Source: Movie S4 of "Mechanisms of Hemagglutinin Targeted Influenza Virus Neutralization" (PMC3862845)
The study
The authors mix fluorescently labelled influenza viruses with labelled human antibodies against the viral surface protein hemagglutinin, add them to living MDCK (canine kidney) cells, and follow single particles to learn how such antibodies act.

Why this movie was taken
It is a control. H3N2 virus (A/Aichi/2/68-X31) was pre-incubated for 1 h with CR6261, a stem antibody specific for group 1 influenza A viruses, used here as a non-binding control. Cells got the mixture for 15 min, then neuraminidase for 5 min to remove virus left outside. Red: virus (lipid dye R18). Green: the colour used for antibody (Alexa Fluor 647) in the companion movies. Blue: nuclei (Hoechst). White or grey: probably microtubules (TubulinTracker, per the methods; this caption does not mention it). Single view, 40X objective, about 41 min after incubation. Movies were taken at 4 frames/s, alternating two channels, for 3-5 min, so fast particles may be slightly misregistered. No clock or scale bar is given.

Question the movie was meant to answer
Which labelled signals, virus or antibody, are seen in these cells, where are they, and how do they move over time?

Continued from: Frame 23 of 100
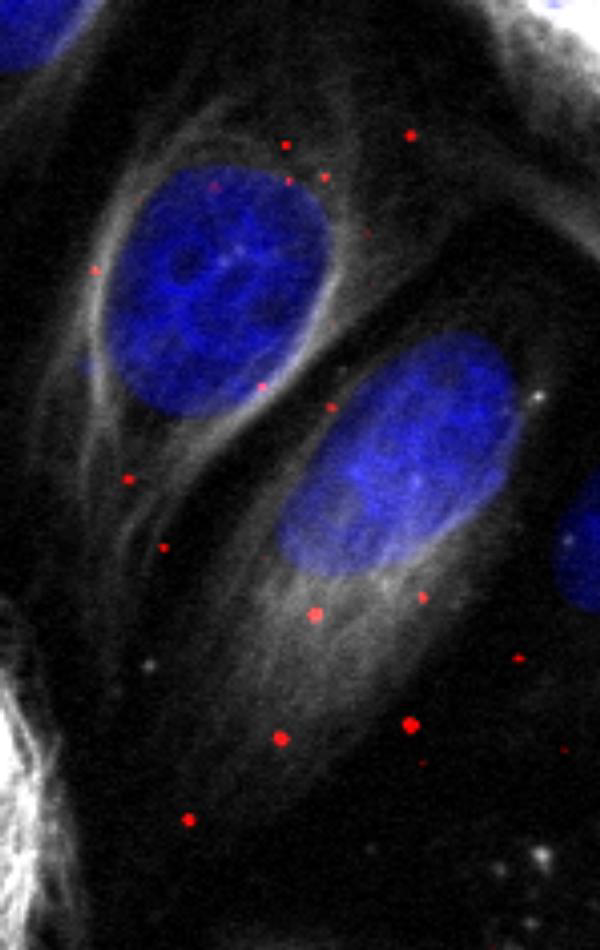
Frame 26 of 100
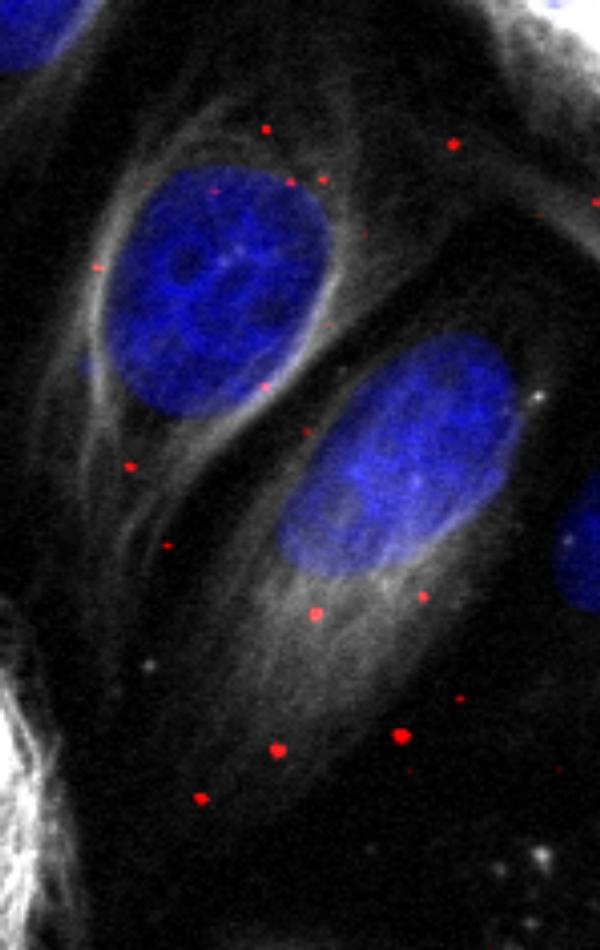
The lower cell reverses its nuclear-flank carrier a second time; it takes two steps, each a little more than its width, back toward the perinuclear cluster, then stops and dims, perhaps leaving focus. It had resumed travel toward the other nuclear end, so microtubules along this flank apparently allow repeated travel both ways, with the motors probably switching. The outermost large carrier continues inward in two steps separated by a pause, while the middle one creeps outward and the innermost stays parked.

Beside this cell, the recently appeared particle seems to make a very fast run, showing only a faint streak before it reappears next to the large particle, then retreats several widths toward nuclear level. If it is the same particle, the two passed without lasting attachment; its identity across the gap is uncertain.

In the upper cell, the particle far to the side of the nuclear end jumps over two widths outward and continues more slowly, probably with kinesin. The former inward runner in the trailing bundles only wanders. The virus carries no visible antibody.

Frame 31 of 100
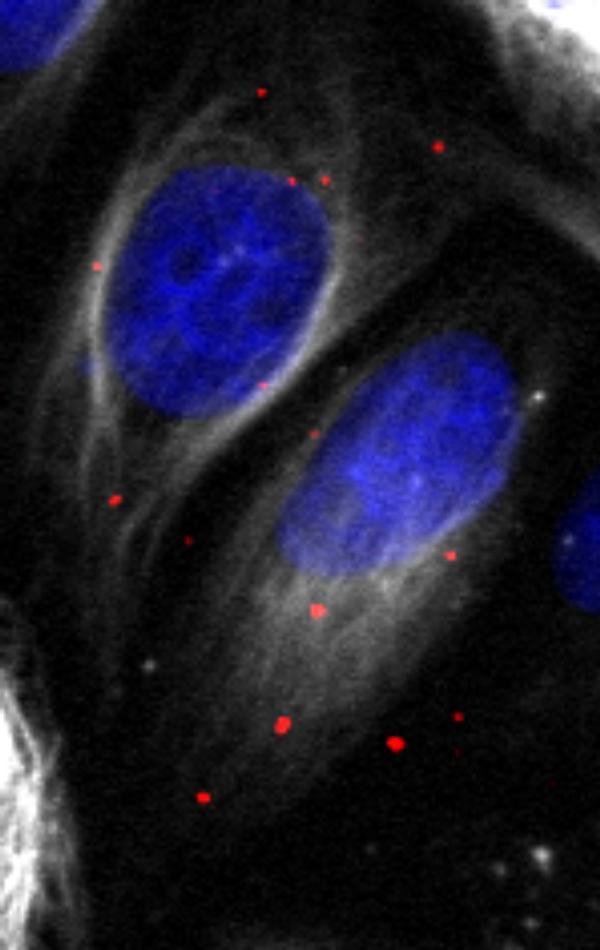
The cells keep shuttling virus both ways, and the clearest run follows the lower nucleus. A small carrier beside the perinuclear cluster waits, takes two short steps, then jumps about two widths and slows near the nuclear edge. It follows the microtubule-rich border, so motor transport, probably by dynein, is likely. The middle large carrier also turns inward, gaining about one and a half widths before pausing, while the outermost steps inward and recoils. The innermost stays parked.

The nuclear-flank carrier stays dim, backs toward the cluster, then returns, so its earlier stop was not final.

In the upper cell, the trailing-bundle particle first jumps inward, then slips back and runs outward about four widths, probably switching to kinesin. The particle beyond the opposite nuclear end runs outward, then wanders, while the far-side one gives back part of its outward run. The small spot beside the lower cell disappears briefly and returns, showing that dropout need not mean fusion or loss. No virus carries visible antibody.

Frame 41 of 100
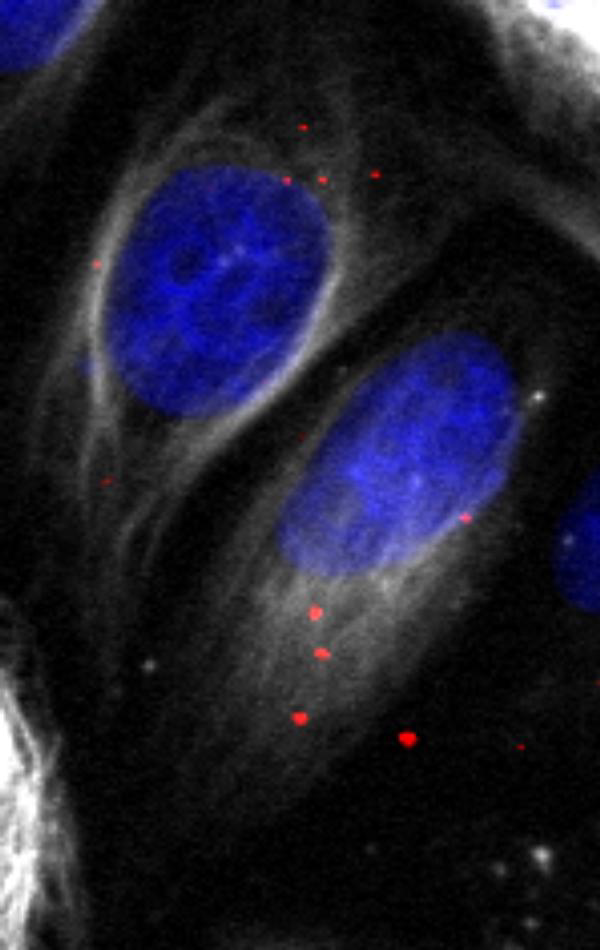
The lower cell makes its longest inward haul so far, bringing a large virus carrier from the cluster's outer end to the innermost carrier's neighbourhood. This is the carrier that had run outward by frame 8. It waits, then covers about fourteen of its own widths in four intervals, the first step the longest, and stops just short of the parked innermost one. In other cells dynein drives most long inward endosome runs [PMC3167862], and the direction and persistence favour it here. The stop suggests a perinuclear holding zone, though the two stay separate, so no fusion is shown. On the way it passes about three widths from the middle carrier, which lurches more than its width outward and then about two widths inward. The smooth, steady path makes an identity swap unlikely.

The small carrier at the nuclear edge pauses, then advances about four widths along that edge in two steps. In the upper cell, the far-side particle waits and runs inward about six widths, while the one beyond the nuclear end first goes outward and then returns. A flanking spot fades in place, from defocus or possibly lipid dilution. No virus carries visible antibody.

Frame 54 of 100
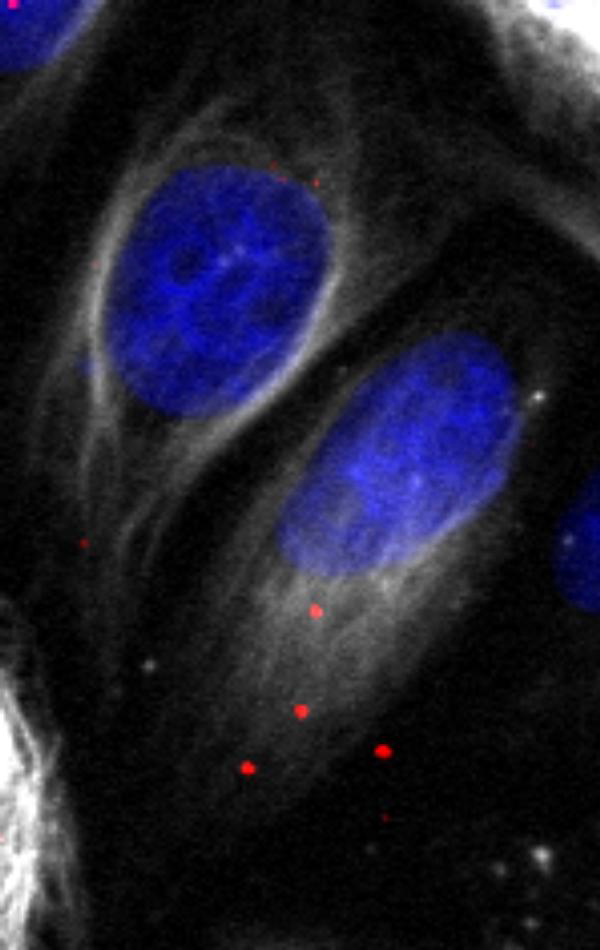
The lower cell sends its newly delivered carrier back out, so the earlier stop beside the innermost carrier was a pause, not lasting capture in a perinuclear holding zone. The carrier wavers, dims, then runs about four widths outward to lie against the middle carrier. The two stay side by side while shifting slightly, then the returned carrier leaves outward by about five widths, probably with kinesin. Both remain distinct afterwards, so they did not fuse permanently; brief tethering or overlap is possible. The innermost carrier stays parked.

In the upper cell, the trailing-bundle particle steps inward, then runs outward and slows. A particle beyond the nuclear end moves in to the nuclear edge, lies against one stationary spot there, leaves it in the next interval, and ends dim but separate beside a second one. Such brief contact is not fusion. The far-side particle fades nearly in place. The carrier at the lower nuclear edge first advances about three more widths along that edge, then is lost; defocus, bleaching or lipid dilution could explain either loss, so neither shows fusion. No antibody accompanies the virus.

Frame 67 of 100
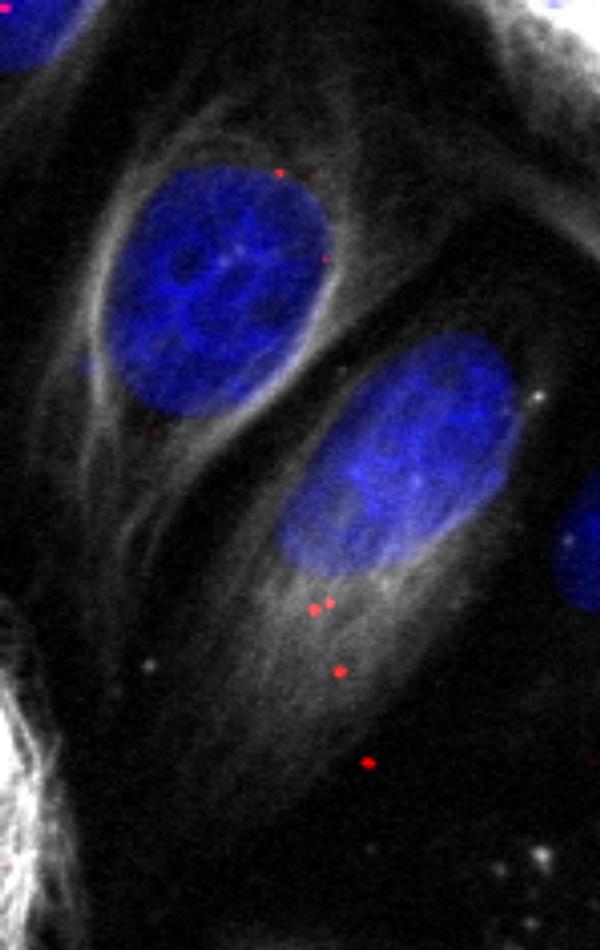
The lower cell turns its outermost virus carrier around and hauls it back almost to the nuclear edge, its second long delivery there. The carrier first goes farther out by over a width, then reverses, briefly drawn out and dim. It next makes a fast run, about seven widths, toward the middle carrier, which had just stepped inward by about two widths and then stopped. After a short slowdown it overlaps the parked innermost carrier and emerges on its nuclear side, so any contact was transient and no lasting fusion occurred. Dynein probably drives both carriers, and the repeated visits suggest the region attracts cargo without holding all of it.

In the upper cell, the trailing-bundle particle drops out, shows faintly twice on the way in, and becomes bright again at the nuclear edge, so it is probably one virus carried inward while out of focus. It then backs outward and dims. At the opposite end, the wandering dim particle returns to one stationary spot, and in the next interval a single, much brighter spot remains. Two overlapping carriers are enough to explain that brightness, so R18 dequenching need not be invoked; whether they joined cannot be seen. No antibody accompanies any virus.

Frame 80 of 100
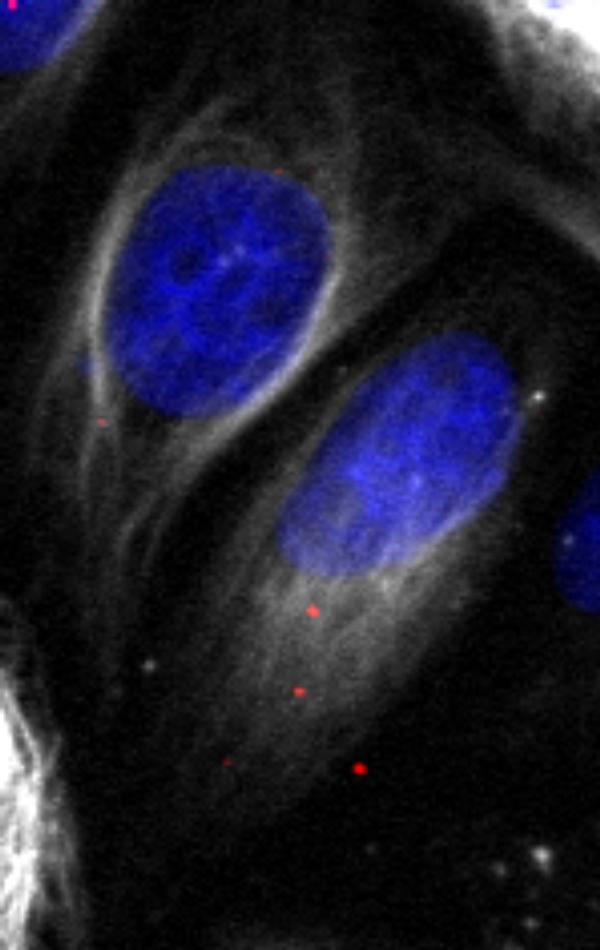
The lower cell's second long delivery also fails to end in capture. After passing the innermost carrier, the delivered carrier creeps about two widths farther to the nuclear edge, slows, and then turns around. It is drawn out along its new heading as it starts back past the innermost carrier, then runs about seventeen of its own widths outward within four intervals and nearly stops. It stays visible at each step of the turn, so this is one carrier, and a switch from dynein to kinesin is the likely cause. It dims steadily on the way out, probably because it rises or sinks out of focus, although lipid dilution cannot be excluded.

The middle carrier dims while drifting, then regains some brightness and steps about two widths outward, so its dimming was probably focus rather than fusion. The innermost stays parked, and the one beside the cell only wavers.

In the upper cell, the bright overlapping signal at the nuclear end is lost in one interval and only a faint spot returns there, as expected if a carrier left or both went out of focus. The nuclear-flank spot is lost, and a faint one appears on a trailing bundle, of unknown origin. No virus carries antibody.

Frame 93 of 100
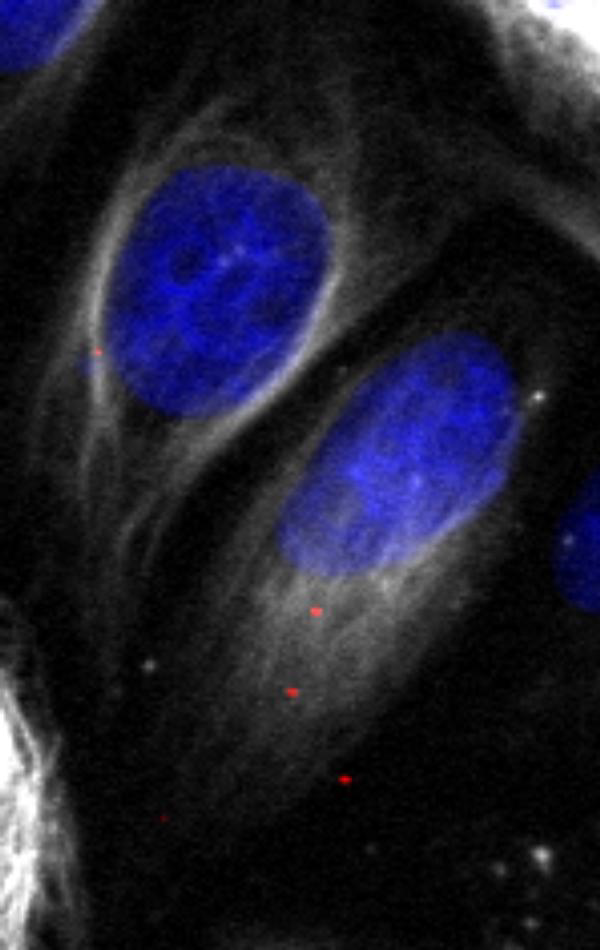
The lower cell keeps its faint outlying carrier on an outward route, then apparently brings it part of the way back. The spot waits, steps about four of its widths outward, drops out, and reappears roughly eleven widths farther along nearly the same line. After another dropout it is about seven widths back along that line. One carrier switching from kinesin to dynein on one track is the simplest reading, though the gaps leave its identity open.

The middle carrier steps more than its width outward, pauses while dim, then brightens and returns toward the nucleus, again favouring focus over fusion. The innermost stays parked. The one beside the cell creeps more than its width away from nuclear level.

In the upper cell, the trailing-bundle spot disappears as one appears about eight widths closer, at the nuclear edge. If it is the same virus, dynein carried it there quickly. It then backs onto the flanking bundle, dims and recovers. The faint spot at the opposite nuclear end is lost, with no sign of why. No virus carries antibody.

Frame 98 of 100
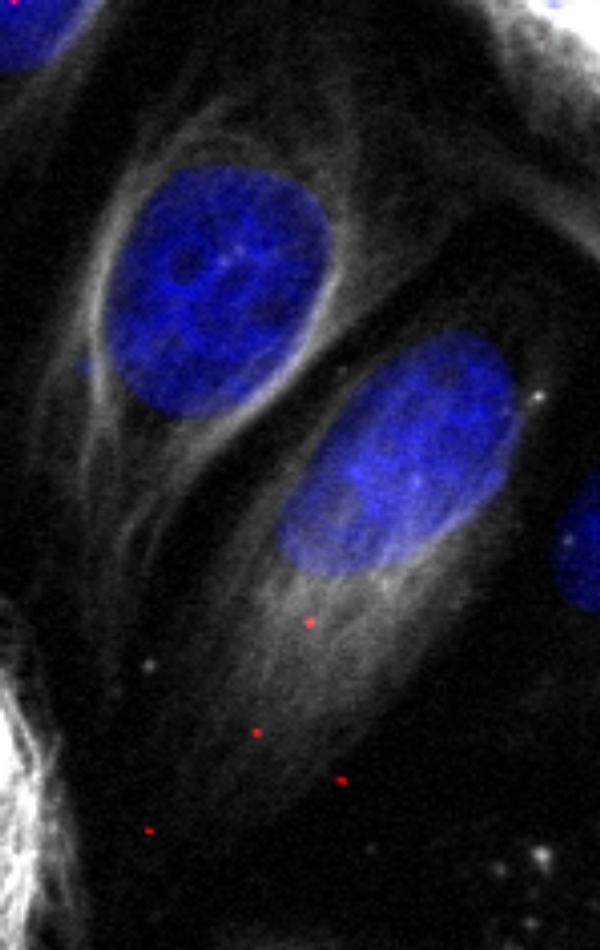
The lower cell now moves three virus carriers outward in the same short period, on similar headings but at different speeds. The middle carrier wavers, then accelerates into a run of about five widths, dimming once and recovering, so its return toward the nucleus was only a brief reversal. The faint outlying carrier first steps inward, pauses, then runs outward more than three widths and brightens, probably coming into better focus. Even the parked innermost carrier creeps outward by about its width, so it is not permanently anchored.

Kinesin probably drives the two runs; the innermost could be slowly hauled or shifted by surrounding cytoplasm. Uniform drift is unlikely, since displacements differ and the particle beside the cell barely moves.

In the upper cell, the nuclear-edge spot flickers dimly and disappears, which does not distinguish defocus from lipid dilution. The spot projected over the neighbouring cell's nucleus, present on and off since the start, reappears after a short absence; it probably lies above or below that nucleus rather than inside. No virus carries visible antibody, as expected for this control.

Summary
MDCK cells take up influenza by endocytosis, and microtubule motors carry the virus-filled endosomes until acidification triggers fusion. About 41 min after incubation, these cells hold scattered R18-labelled carriers that run, pause and reverse independently. With no clock, I time events by frame. In the lower cell, one large carrier, followed step by step, runs outward in frames 6-10, is hauled back to the parked innermost carrier by frame 41, sent out by 54, returned almost to the nuclear edge by 67, and turned around there at 72 to run far outward by 80. The upper cell shows inward runs (15-17, 23) and outward ones (31). Dynein and kinesin probably alternate on the same cargo. Visible virus falls from about thirty spots in frame 1 to about five in frame 98. Gradual, widespread dimming, seen also in the paper's other non-binding control, suggests bleaching and a detection cut-off more than fusion. The nuclei and microtubules are unchanged throughout, so they are almost certainly a still reference image, and the links I drew to particular microtubules are weak.

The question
Only virus signal is seen, and no particle carries visible antibody in any frame. Virus lies around the nuclei, in the microtubule-rich cytoplasm and in dark areas that may be thin cell margins. It moves in both directions, with long runs by frames 8, 41, 67 and 80 and stationary periods between. The movie answers clearly which signal is visible and that virus moves, and only partly where the virus is: a single view cannot assign depth or compartment. Missing antibody agrees with CR6261 not binding H3 virus. Companion movies with binding antibody show it plainly on most virus, and the other non-binding control shows none; this movie itself has no internal positive check, so faint antibody cannot be excluded. Fusion and infection are not answered.

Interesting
1. Virus still shuttles both ways late after uptake, without obvious net collection at the nucleus (frames 8, 41, 54, 67, 80). One carrier makes the round trip twice. The reversals are secure for the large carriers; opposing motors are a probable cause. Fast tracking with live microtubules and separate dynein or kinesin inhibition would test this.

2. The innermost carrier near the lower nucleus stays almost fixed from about frame 23 to 95, while a mobile one twice comes to it and leaves again (41, 67, 72). In the upper cell, a wandering carrier likewise touches one edge spot and leaves (50), then joins another (59) until the signal is lost (75). These regions may slow cargo without capturing it, or the carriers may only overlap in projection. I am sure of the visits, unsure of contact. Volume imaging with Rab7 and LAMP1 markers would help.

3. Small spots mostly vanish early, while several large ones in the lower cell last to frame 98. The large ones start brighter and dim too, the parked one to about a fifth, so starting brightness may explain much of the difference; several virions or dequenched R18 per carrier could add to it. Brightening in place would not prove fusion here: the clearest case coincides with two carriers overlapping, and even with a self-quenching lipid dye, lipid mixing needs a second virus label to rule out focus changes [PMC3974867]. Compare fixed-dye bleaching controls and bafilomycin-treated cells, and add a genome or core label.

